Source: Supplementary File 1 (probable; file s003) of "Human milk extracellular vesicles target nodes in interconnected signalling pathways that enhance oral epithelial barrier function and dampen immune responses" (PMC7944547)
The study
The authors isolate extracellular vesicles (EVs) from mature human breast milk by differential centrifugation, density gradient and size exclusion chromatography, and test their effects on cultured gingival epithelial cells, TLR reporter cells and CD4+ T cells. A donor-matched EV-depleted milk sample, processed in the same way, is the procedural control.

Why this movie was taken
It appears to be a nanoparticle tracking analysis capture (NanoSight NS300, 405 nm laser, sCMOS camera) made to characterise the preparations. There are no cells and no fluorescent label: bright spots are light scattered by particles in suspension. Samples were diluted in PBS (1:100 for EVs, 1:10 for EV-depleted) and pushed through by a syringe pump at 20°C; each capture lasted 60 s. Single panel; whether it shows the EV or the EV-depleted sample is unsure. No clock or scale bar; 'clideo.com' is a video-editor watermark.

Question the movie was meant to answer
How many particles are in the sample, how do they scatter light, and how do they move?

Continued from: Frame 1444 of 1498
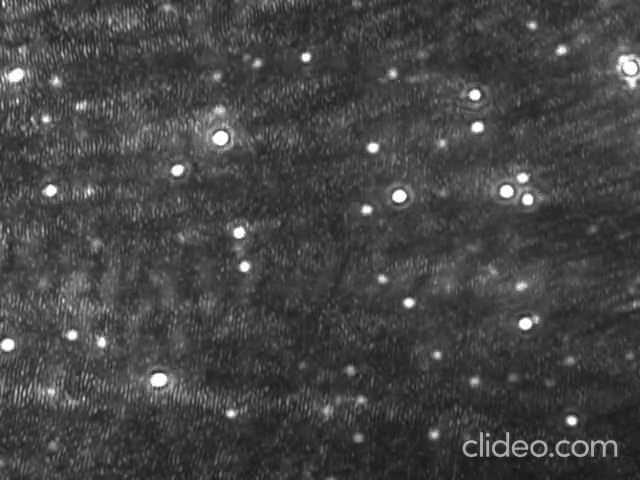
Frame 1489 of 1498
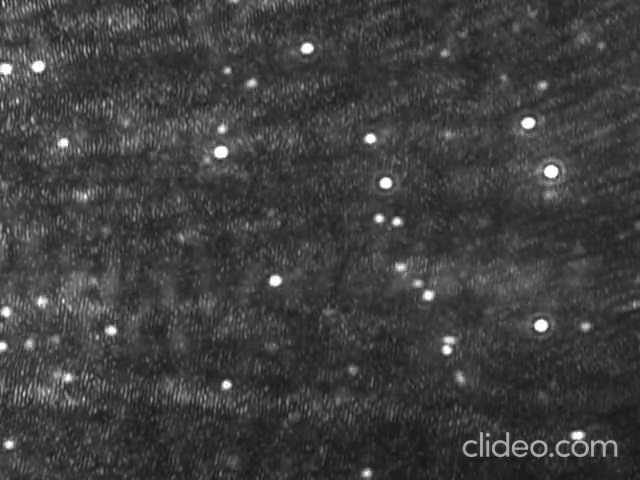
Convergence and turnover now remove several strong scatterers, leaving binding unresolved to the last. The right-of-centre trio closes up over 0.6 s: two particles merge and a third touches them until about 1.2 s. By 1.8 s, a single ringed spot with only a faint neighbour remains, scattering no more strongly than one particle did before. That makes fusion unlikely; overlap followed by loss from focus fits better, though brief sticking remains possible.

The intense lower-left particle loses its rings by 0.6 s, fades and is no longer recognisable at the end. Its strong scattering therefore depended largely on depth. The reverse happens left of centre, where a moderate particle drifts rightward and brightens at about 1.2 s. The upper-left trailing scatterer closes on its leader by 0.6 s without reaching it, then drops back and fades.

The flaring particle leaves at the right edge, as pump flow predicts. About 40 particles remain visible, so the count has stayed within a narrow range; their identity as vesicles is still undetermined.

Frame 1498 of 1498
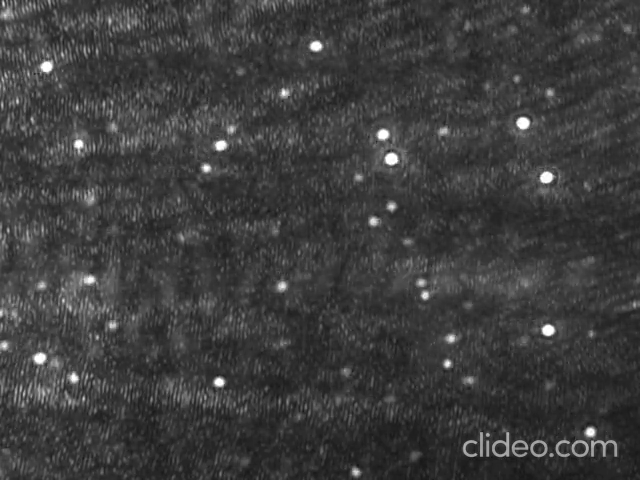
Diffusion outweighs pump flow in these closing moments, as expected over about 0.4 s: random displacement grows with the square root of time and drift grows in proportion to it, so Brownian steps show most over short intervals. The top, upper-left and lower-right scatterers still advance rightward, but the two at upper right slip slightly leftward. The upper-central pair converges mainly because its lower member moves upward.

The stacked pair right of centre parts within about 0.1 s, and the chain above it tightens and then spreads, again favouring overlap over adhesion. A lower-left particle brightens early in the interval while the lower-right scatterer loses its rings, consistent with movement in depth.

About 40 particles remain visible, so the capture ends as a mostly dispersed, unequally scattering suspension with no proven aggregation. The near-empty companion capture suggests this is the vesicle preparation, but scatter alone cannot say how many of these particles are vesicles; that needs membrane or tetraspanin markers.

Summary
Particles from processed human milk, probably the extracellular vesicle preparation, are suspended in PBS, where solvent collisions jostle them while a pump carries them slowly rightward. Over the 60 s capture they stay largely dispersed, with about 35–55 obvious particles in view at any moment, or roughly 65–75 with the faintest specks. The drift is steady, near 1.7% of the field width per second, with no net vertical movement. Random steps hide it over fractions of a second, but it overtakes them after one to two seconds, so nearly all particles followed for 3 s or more end further right. Particles spread as widely across the flow as along it, so Brownian motion explains why some run ahead and others stall, without needing flow that varies with depth. More than four in five tracks end inside the field, so movement in and out of focus, more than flow, replaces what is seen. Doublets and triplets form and part throughout, usually within a second or so. A very intense particle straddles the lower-left edge from about 43 s, enters near 46 s and dims by 49 s; there another, or the same one again, becomes intense at 51 s, stays ringed past 55 s, and is unrecognisable by the end. One at upper right flares repeatedly from about 49 s. Scattering thus depends strongly on depth and illumination as well as size. No lasting aggregation or fusion is demonstrated.

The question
Partly. About 40 obvious particles are typically visible (frames 1, 796, 1252, 1372 and 1498), but this is not a concentration: that needs the observed volume, the dilution (1:100 or 1:10) and replicate captures. The particles scatter very unequally, from faint specks to intense, ringed spots, clearest in frames 1252 and 1372. They move by Brownian motion on a uniform slow drift, shown by tracks between frames rather than any single frame. The brightest fifth diffuse only about 20% more slowly than the dimmest, so brightness is a poor guide to hydrodynamic size; with no scale bar, absolute size remains unmeasured. The paper's companion capture holds almost no particles (about 0.3 per frame on average, never more than two found). If that is the depleted control, depletion removed nearly all detectable particles, but neither file is labelled, and scatter cannot establish that these particles are vesicles.

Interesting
First, one particle flares repeatedly from about 49 s until it leaves. Its short steps suggest roughly 1.5 to 2 times the typical diameter, as a large vesicle or small cluster would have. Tumbling should take only milliseconds at a few hundred nanometres, too fast for flicker over 0.1–0.5 s, so changing depth, uneven illumination or interference is likelier. Confidence is moderate. Faster imaging with three-dimensional tracking and depolarised scattering could separate these.

Second, close encounters rarely last. Neighbouring pairs are about as common as random placement predicts, and even the right-of-centre pair's contact (about 55–57 s, 1.2 s long) falls within what roughly one in twenty chance overlaps would reach. Surface charge or glycans might keep particles apart, but most contacts are probably overlap in projection. Confidence in colloidal stability is moderate. Encounter times could be remeasured after changing salt, calcium or glycans.

Third, ringed scatterers are scarce at first, most numerous at 50–56 s and nearly gone at the end, while the total count changes little. Operators focus particles to points without rings [PMC3760643], so this may be focus or depth rather than composition; the intense lower-left particle of 51–58 s diffuses at an average rate despite its rings. A patchy minority of large vesicles, lipid particles, casein micelles or clusters is still possible. Confidence is low. Replicate captures, membrane and tetraspanin labels, detergent, and calcium chelation to disperse casein [PMC11648521] would help.

